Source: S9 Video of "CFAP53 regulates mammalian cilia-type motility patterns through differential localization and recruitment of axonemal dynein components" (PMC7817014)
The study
The authors use mutant and tagged mice to ask how the coiled-coil protein CFAP53 and axonemal dynein heavy chains, including DNAH9, contribute to the motility of different cilia types: single 9+0 cilia of the embryonic node and 9+2 cilia of the trachea and brain ventricles. They made a Dnah9 knockout lacking exon 30.

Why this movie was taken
It is the Dnah9+/+ (wild-type) control for the brain ventricle, to be compared with a matching movie from Dnah9-/- mice. It shows ependymal cilia in brain tissue kept in high-glucose DMEM and filmed at 25°C with a high-speed CMOS camera. Single greyscale panel, transmitted light; no fluorescent marker or colour is mentioned. The caption gives recording at 200 frames/s and playback at 20 frames/s (ten times slowed); the methods give 500 frames/s for ependymal cilia, so the rate is slightly unsure. The file has 100 frames, with no printed clock. Scale not given.

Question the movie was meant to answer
Do ependymal cilia of a Dnah9+/+ mouse move, and if so, with what pattern?

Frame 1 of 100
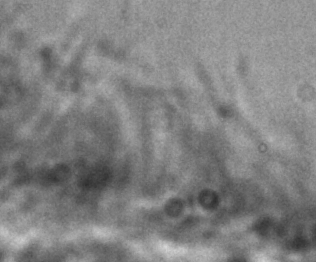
Multiciliated ependymal cells line the brain ventricle, and here their apical surface is seen in profile, with tufts of motile cilia reaching into the fluid that stands in for cerebrospinal fluid. Each cilium is built on a 9+2 axoneme. Outer and inner arm dyneins, DNAH9 probably among the outer-arm heavy chains, burn ATP to slide neighbouring doublets, and because the doublets are linked and anchored at the basal body, sliding becomes bending. In healthy ventricles these bends form a forward power stroke and a recovery stroke in a shared direction, which moves fluid along the wall. This wild-type animal has intact Dnah9, so its beat is the baseline for judging what loss of DNAH9 costs.

At this moment the tissue still carries its cilia: faint, slender streaks, some upright and some leaning, rise from the dense cell border into the clearer lumen. They differ in tilt and curvature, which would fit cilia caught at different stroke phases, but one still image cannot separate beating from fixed bends. Overlapping, out-of-focus cilia also blur together. The ringed round bodies at the surface and the small ringed particle in the lumen are probably dust in the light path rather than vesicles or blebs, because the same constellation, turned, lies over the tissue in the companion Dnah9-/- and tracheal movies; they serve only as fixed landmarks. Frames are 5 ms apart at 200 frames/s (2 ms at 500), so later frames should reveal any beat.

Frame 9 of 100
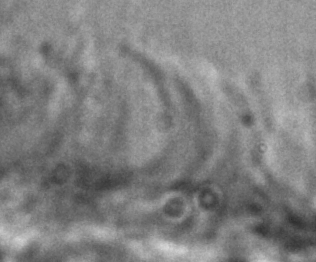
The cilia are beating, which settles the earlier doubt about fixed bends. Over eight frame intervals (about 40 ms at 200 frames/s, or 16 ms at 500), shafts in the central tuft go from nearly upright with tips folded over to broad arcs. Their middle parts bow toward the right-hand cilia while their tips lag behind, pointing the other way. The cell layer beneath them does not shift, so the axonemes are bending rather than the tissue drifting.

Neighbouring shafts curve the same way, which suggests shared basal-body polarity and similar timing. Dyneins active on one side of each axoneme probably drive this bend, while viscous drag and passive stiffness hold back the tip. A trailing tip fits a recovery stroke, but could also be the start of a power stroke; the return sweep is needed to decide. A small dark granule among the cilia shifts steadily the same way, perhaps stuck to a cilium or pushed by fluid, so it is weak evidence for flow.

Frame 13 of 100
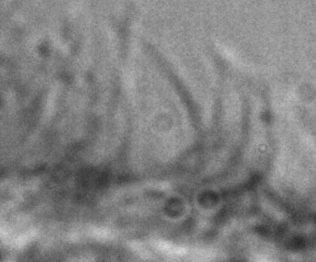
The same bending stroke continues: the cilia are moving their lower parts first, with their outer halves following. Over four frame intervals (about 20 ms at 200 frames/s, or 8 ms at 500), the most distinct central shaft changes from a smooth arc to a sharper elbow. Its lower segment now lies low over the ependymal surface, while its outer half is nearly straight and still points back. Shafts nearer the granule also advance their lower parts before their tips. Overlap near the bases makes it hard to follow one cilium throughout.

Bending concentrated low on the shaft probably reflects dynein-driven sliding there, with the outer doublets sliding little and the tip dragged through the fluid. This strengthens the recovery-stroke reading, but no return sweep has appeared yet. Cilia on the other side of the central gap stand nearly upright instead, so timing differs along the tuft, perhaps as a metachronal lag. The granule keeps moving beside a shaft, which favours carriage by a cilium over free flow.

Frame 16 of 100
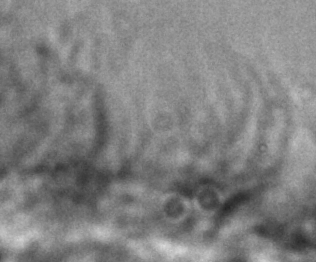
The cilia near the granule are still bending in the same direction, and the bend now involves more of each shaft. Over three frame intervals (about 15 ms at 200 frames/s, or 6 ms at 500), their lower segments lie low over the ependymal surface, while the upper parts curve into broad, nested arcs with tips still trailing. The central shaft's sharp elbow softens and fades among these arcs, so its bend has probably spread toward the tip as sliding engages further along the axoneme. Movement out of focus could also explain the fading.

Across the gap, a cilium in the other group comes into clear view, bowed the same way with its tip folded back. It resembles the central tuft at frame 9, which supports the earlier idea of a phase lag between neighbours, although a metachronal wave needs repeated cycles to show. The granule dims and is lost, so it no longer tells us about flow. No return sweep is visible, so the stroke's identity remains provisional.

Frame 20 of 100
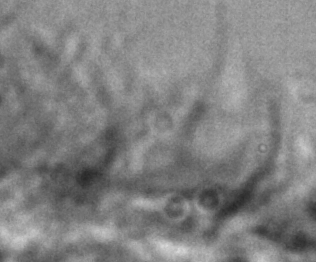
The cilia beyond the central gap are uncurling: the bend that began low on each shaft has run outward, and the tips are catching up. Over four frame intervals (about 20 ms at 200 frames/s, or 8 ms at 500), nested arcs with backward-trailing tips give way to a clearly outlined cilium whose base lies low over the ependymal surface and whose outer half stands nearly upright. This base-to-tip order fits sliding that spreads along the axoneme, and it strengthens the recovery-stroke reading.

In the last two frames a long, extended cilium comes into view over the gap, reaching far into the lumen. It could be starting the opposite, power stroke, but its base is hidden and it may simply have swung into focus, so no return sweep is established.

In the other group, a broad arc advances and then bends more sharply low down with its upper part leaning back, repeating the central tuft's earlier sequence several frames later. That favours a real phase lag between neighbours.

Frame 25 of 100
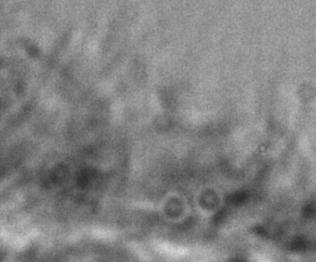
The tuft now shows the first good sign of the return sweep that earlier notes were waiting for. The long cilium over the gap stays extended and swings back against the bending seen so far: its lower visible part shifts first, then the whole shaft moves and fades within about two frames. Two frames later, a similarly straight, upright shaft stands among the cilia on the far side of the gap. It may be the same cilium at the end of a fast sweep or a neighbour in the same phase.

An extended shaft moving one way, and low, curled shafts moving the other, fit a power and a recovery stroke. Opposing doublet sets probably take turns as their dyneins switch activity. Meanwhile, the other group sharpens into a hooked bend, then blurs, and faint low arcs appear over the gap, perhaps further cilia in recovery.

All this takes about 25 ms at 200 frames/s (10 ms at 500). Focus loss hides whole-cilium paths, so a full cycle is not yet traced.

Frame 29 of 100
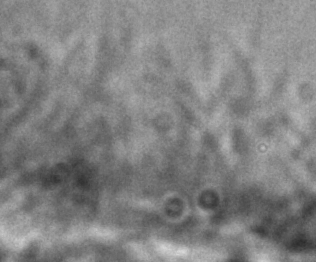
The tuft is now in a collective return sweep, probably the power stroke, as cilia over the gap and in the group beyond it unfold from low, bent postures. Over about 20 ms at 200 frames/s (8 ms at 500), most of the visible ciliary structure, including the opposite group, moves against the earlier recovery direction, and over the gap it moves nearly as fast as recovery did at the start of the movie. Shared direction and timing fit basal bodies with common polarity.

Meanwhile a dark, elongated segment beside the right-hand round body rises steadily away from the ependymal surface, and a low arc over the gap lifts too. Long, steeper shafts then reach into the lumen, crossing one another in projection. The rising segment is probably a bend travelling outward as dynein-driven sliding passes along the axoneme, although overlapping shafts or a carried particle could look similar. Extending the shaft lets each cilium push more fluid during the sweep, but no single cilium can be followed through it. At the far edge of the opposite group a broad arc still has its tip folded back, so postures are not uniform across the tissue.

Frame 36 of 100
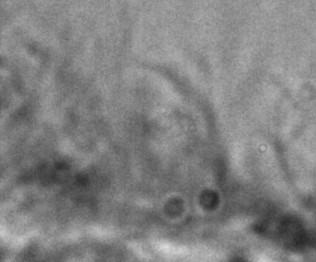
The extended cilia have probably made a quick power stroke, and those beyond the gap are now starting a slower recovery. First the rising segment joins a long, upright shaft, which supports the unfolding reading. Within about two frames that shaft is lost from view and a broad arc appears, its tip pointing back over the gap. I cannot follow one cilium through the switch, so a neighbour coming into focus remains possible.

Over the last three frames the arc shifts steadily the other way: its lower part, beside the right-hand round body, turns more upright and its middle bows outward, while its tip lags. Dynein activity has probably switched to the opposing doublets, starting a new bend near the base.

This posture resembles the central tuft at frame 9, but it stands at a different place, and the tissue as a whole does not look as it did then. It therefore shows neighbours passing through similar shapes at different times and gives no beat period yet. The opposite group keeps its own mixture of curved postures, so timing still differs across the tissue.

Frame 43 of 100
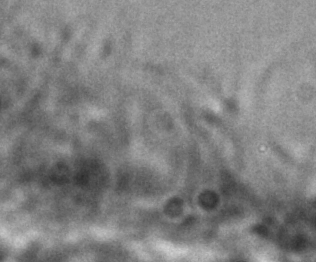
The cilia beside the right-hand round body are continuing their recovery bend. Over the first two or three frames, the clear shaft's middle bows further outward while its tip still trails over the gap. The arc then breaks up, and by the last three frames several fainter, nested arcs fan out from about the same place. Neighbouring axonemes are probably bending together, each slightly out of step. Short dark spots among them may be shafts crossing or seen partly end-on, which would fit some movement out of the focal plane.

Nested arcs followed the first broad arcs at frame 16, so a similar order of shapes is repeating here, but at a neighbouring site. The tissue as a whole still matches none of its earlier states, so a full beat has probably not yet passed.

Elsewhere, a cilium beyond the small ringed particle flattens its lower segment while its upper part curves the opposite way, possibly as its stroke reverses. In the opposite group, nearly parallel, extended shafts appear and then fade, so phases remain mixed.

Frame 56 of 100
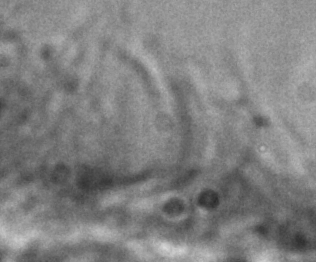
A fresh recovery stroke is passing through the cilia over the gap, while those beside the right-hand round body, which began earlier, continue theirs. That neighbouring group's arcs blur for a few frames before frame 49, but its leading edge keeps creeping outward to frame 56, so its recovery is not over. Between frames 49 and 52, several nested arcs sharpen over the gap, all with tips trailing back. By frame 56 the bowed shafts have advanced toward the right-hand cilia, and a dark lower segment lies almost flat along the ependymal surface. The basal bend is probably growing and moving outward as dyneins slide the doublets. Keeping the shaft low would reduce backward drag on the fluid.

The scene over the gap now looks most like frames 7–9, which gives the first whole-beat estimate: about 47–49 frames, or roughly 4 Hz at 200 frames/s (10 Hz at 500). A dark granule is again moving alongside the shafts, close to where one moved at that earlier phase, which favours something carried by a cilium over a particle washed away by flow. Because the two groups started recovery at different times, their phases still differ.

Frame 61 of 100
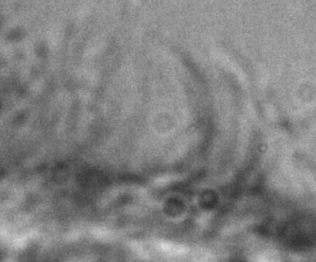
The cilia over the gap are still in recovery, and this is one of the clearer stretches of it. Over five frame intervals (about 25 ms at 200 frames/s, or 10 ms at 500), the dark arc moves steadily toward the right-hand cilia, its middle bulging further while its tip keeps trailing. An oblique lower segment sharpens above the round bodies, then fades. Sliding is probably still feeding a bend outward from the base, with drag delaying the tip.

Movement over the gap has now run in the recovery direction for about 20 frames, since about frame 41, nearly as long as the return movement before it (frames 20–41). At this site the strokes therefore differ more clearly in posture, curled against extended, than in duration, although overlapping cilia may lengthen both. Beside the right-hand round body the contrast is stronger: return took about 10 frames from frame 25, whereas recovery has already lasted more than 20. That supports a slow recovery and fast power stroke there.

By frame 61 another curved shaft emerges near the small ringed particle, probably a neighbour in a similar phase. A dark granule moves outward with the cilia, probably carried by them. The opposite group shows faint, steep, nearly parallel shafts, still in a different phase.

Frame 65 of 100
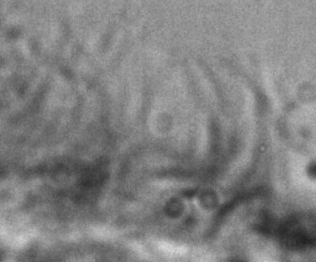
The cilia over the gap are probably nearing the end of recovery, and a bend of opposite curvature is now forming near their bases. Over about 20 ms at 200 frames/s (8 ms at 500), the broad arc tightens into an elbow, with its lower segment nearly flat along the ependymal surface and its outer part almost upright. In the last two frames, a low hump lifts behind that elbow. Beside the right-hand round body, a lower segment that curved up into the neighbouring arc likewise bows the other way by frame 64.

Such S-shaped postures are expected when the dyneins on one set of doublets take over near the base while the previous bend is still travelling outward. The reversed basal bend could raise the shaft for its power stroke, but no fast sweep has followed yet. Overlapping neighbours could also produce the hump, although its appearance in both places favours a real reversal. The opposite group again shows mixed arcs and leaning shafts.

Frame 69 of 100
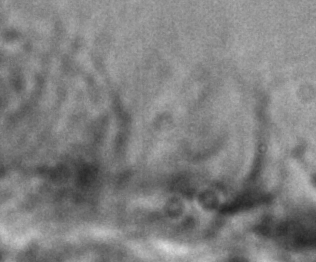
The cilia over the gap seem to be leaving recovery: the low hump of opposite curvature rises into an oblique arc by frame 67, then gives way to steeper, straighter streaks before fading. Movement over the gap has just turned against the recovery direction, though still slowly. The reversed basal bend is probably travelling outward and unfolding the shafts as dyneins on the opposing doublets take over. This takes about 20 ms at 200 frames/s (8 ms at 500). Overlap prevents following one shaft, and no full power sweep is visible.

Beside the right-hand round body, the lower segment keeps the humped curvature it had taken on by frame 65 but stays low against the surface, so the reversal there has not yet travelled outward. The arc above it loses its backward-trailing tip and stands nearly upright, its bend concentrated low, as in late recovery.

The near edge of the opposite group now advances a broad arc toward the gap, its tip trailing. That group is still finishing recovery as its neighbours unfold, again supporting a phase lag.

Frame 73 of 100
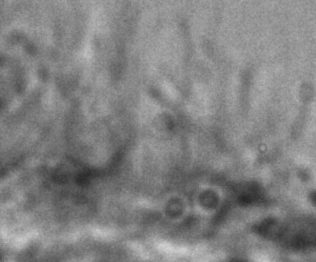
The cilia are passing from late recovery into an extended posture and a return movement, over about 20 ms at 200 frames/s (8 ms at 500). At the near edge of the opposite group, the broad arc loses its trailing tip within two or three frames and becomes a long, steep shaft, bent sharply just above a base lying flat on the ependymal surface. The bend has probably run out along the axoneme, leaving curvature only near the base, as at frame 20.

From about frame 70 the structure over the gap and along that near edge moves together against the recovery direction, at a speed close to that of recovery itself. Steeper streaks replace the oblique arc over the gap. The power stroke has therefore probably begun in both places, although no single shaft can be followed through it. An upright shaft reaches faster, farther fluid, so this posture suits the stroke.

Beside the right-hand round body, the upper shaft straightens and drifts back toward the gap as its lower segment tilts up, so the reversed bend held low there is beginning to move as the opposing dyneins take over. This group is turning several frames later than the gap.

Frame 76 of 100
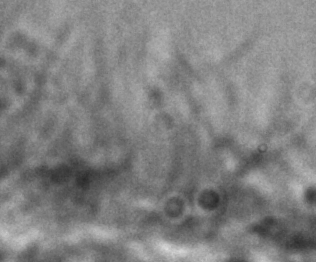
The cilia beside the right-hand round body are unfolding as a bend travels outward, so their recovery stroke is ending. A dark lower segment leaves the ependymal surface, rises in every frame and becomes an oblique streak beneath the small ringed particle, while the low arc next to it lifts into a hump joined to a long, leaning outer shaft. All this takes about 15 ms at 200 frames/s (6 ms at 500). The dyneins' basal bend is probably moving along the axoneme and raising the shaft, though overlapping cilia could contribute.

The same dark segment rose here between frames 26 and 29. That places about 47–49 frames between similar phases at one site, roughly 4 Hz at 200 frames/s (10 Hz at 500), which agrees with the recurrence over the gap at frame 56.

In the opposite group, the steep shaft fades while its flat base remains, and the surrounding structure moves back against the recovery direction. It has probably begun its power stroke, although loss of focus prevents following it.

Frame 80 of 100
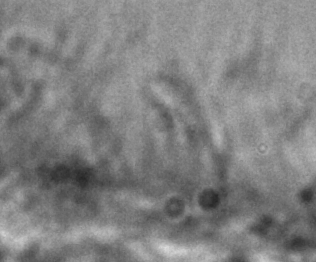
The cilia beside the right-hand round body are finishing one stroke and probably starting the next. The bend seen rising at frame 76 keeps moving outward: a dark hump climbs well above the small ringed particle in each frame, about 20 ms in all at 200 frames/s (8 ms at 500). Over the same interval the oblique segment at the surface gives way to a nearly upright lower shaft, so the base has swung back toward the gap within about three frames. That would fit a quick power stroke driven by the opposing dyneins, although overlap prevents tracing one cilium from base to tip.

By frame 80 this upright shaft leads into a broad arc whose tip trails over the gap, with a fainter arc inside it. The cilia here most resemble those at frames 33–34, about 46–47 frames ago. That supports the recent 47–49-frame estimate, roughly 4 Hz at 200 frames/s (10–11 Hz at 500).

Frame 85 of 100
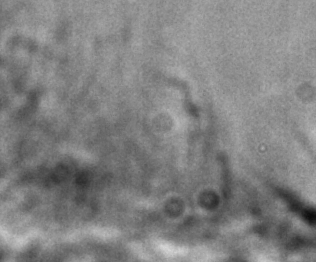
The cilia beyond the small ringed particle are probably completing a power stroke while those beside the right-hand round body are in early recovery. An almost straight, oblique shaft comes into view within one frame, at frame 82. Over the next three frames, about 15 ms at 200 frames/s (6 ms at 500), it leans further back toward the gap and sinks nearer the ependymal surface. A straight axoneme swinging about its base, against the recovery direction, is what a power stroke should look like. Its base is out of view, however, so a trailing outer segment being drawn down remains possible.

Beside the right-hand round body, change is slower: the lower shaft bows slightly outward and the arc above it becomes steeper while its tip still trails. The opposing directions again show neighbours out of phase.

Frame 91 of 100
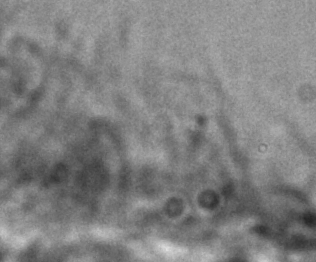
The cilia beside the right-hand round body are in mid-recovery, while those beyond the small ringed particle are turning from one stroke to the next. Over 30 ms at 200 frames/s (12 ms at 500), a long outer shaft beside the round body sharpens and bows steadily away from the gap. The steep lower segment gives way to a dark spot near the surface, and a faint tip still trails. Dyneins are probably enlarging the basal bend as before.

The straight oblique shaft barely moves until frame 88, then fades into a low arc by frame 91. That fits a power stroke ending near the surface and a new bend beginning, although another cilium could have replaced it.

At the near edge of the opposite group, a diffuse oblique band yields within about three frames to a hooked arc, probably early recovery. This part of the tissue now looks most like frame 44, 47 frames ago, so the beat period holds here too. The broad arc seen at frame 69 belonged to late recovery of the previous beat, so the 22 frames since then span the return sweep and the start of the next recovery.

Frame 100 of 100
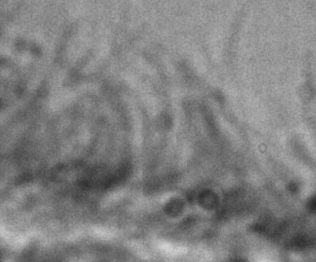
The ependymal cilia end the movie still beating, with recovery now passing through the near edge of the opposite group and over the gap. Across about 45 ms at 200 frames/s (18 ms at 500), a dark lower segment sharpens flat along the surface from frame 95 and turns up toward the gap, while nested arcs build above it. Dynein-driven bending is probably again concentrated near the bases. The tissue now looks most like frames 50–53, about 47–50 frames ago, which again gives roughly 4 Hz at 200 frames/s (10 Hz at 500).

Beside the right-hand round body, the bowed shaft gives way to straighter, oblique ones, and a faint, steep shaft reaches far into the lumen from frame 97, perhaps a cilium extending after recovery. Behind the near edge, a long straight shaft holds its lean for several frames, so phases remain mixed.

These wild-type cilia therefore move by repeated, asymmetric bending: they are curled with trailing tips in one direction and more extended in the other, probably recovery and power strokes, although no single cilium was traced through a cycle. What DNAH9 contributes needs the knockout comparison.

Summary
Ependymal cells move fluid along the ventricle wall with 9+2 cilia, in which ATP-driven dyneins slide linked doublets and so bend the shaft. The wild-type cilia beat throughout the movie, about 0.5 s at 200 frames/s (0.2 s at 500), or about two beats. From frames 1 to 19 (first 90 or 36 ms), bends began low on the shafts and moved outward while the tips trailed, probably as a recovery stroke. Movement then turned the other way, first over the gap near frame 20, then in the opposite group near frame 24 and beside the right-hand round body near frame 25, with extended shafts. Recovery resumed beside the round body at about frame 35 and over the gap at about frame 41 (200 or 80 ms). The gap turned again at about frame 65 (320 or 128 ms), the opposite group's near edge at about 67 and the round-body group at about 76. Nested arcs were rebuilding at frames 95–100. The tissue repeated itself after 47–49 frames everywhere, roughly 4 Hz (10 Hz at 500). The cell layer beneath did not shift.

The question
Yes, Dnah9+/+ ependymal cilia move. The movie answers this clearly: frames 1–9 show shafts changing shape above a stationary cell layer, and bending continues to frame 100. It answers the pattern only partly. The bending is roughly planar in this view, back and forth, with a curled phase whose tips trail (frames 1–19, 41–65) and a straighter return (frames 20–41, 66–86). That favours recovery and power strokes; in the authors' companion wild-type ventricle movie, the traced cilium likewise returns curled and sweeps the other way more extended. Beside the round body, recovery lasted about 30–40 frames and return about 10. Over the gap, where groups overlap, the directions lasted about 25 and 21 frames, so a fast power stroke is not shown everywhere. Overlap and focus loss prevented me from following one cilium through a cycle. The frequency depends on the uncertain frame rate; 10.7 Hz was reported for wild-type mouse ependymal cilia at ambient temperature (cited in PMC3555703), close to the 500 frames/s reading, but that does not settle it. The companion Dnah9-/- movie also shows moving cilia, so this movie alone cannot show what DNAH9 contributes.

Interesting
1. Nearby groups hold different phases: the gap turned into its return before the opposite group's near edge (by about 2–4 frames) and the round-body group (by about 6–11), in both beats. This could be metachronal coordination through fluid coupling. The phase difference is fairly sure; a travelling wave is unproven. Kymographs along the surface over many beats, repeated in more viscous medium, would test it.

2. Reversed curvature seems to start near the base before the earlier bend has left the shaft (frames 63–70), which could mean that dynein switching begins proximally. Confidence is low to moderate, since shafts overlap. Sparse membrane labelling and curvature tracing of single cilia, at different viscosities, could separate switching from drag.

3. A small dark granule moved alongside cilia in frames 1–14, and one did so again near the same site in frames 50–60, one beat later. That favours something carried on a shaft over net flow, which was not shown. Confidence is moderate, since crossing shafts could also look dark. Tracer beads filmed over many beats, with labelled cilia, could distinguish sticking from transport.

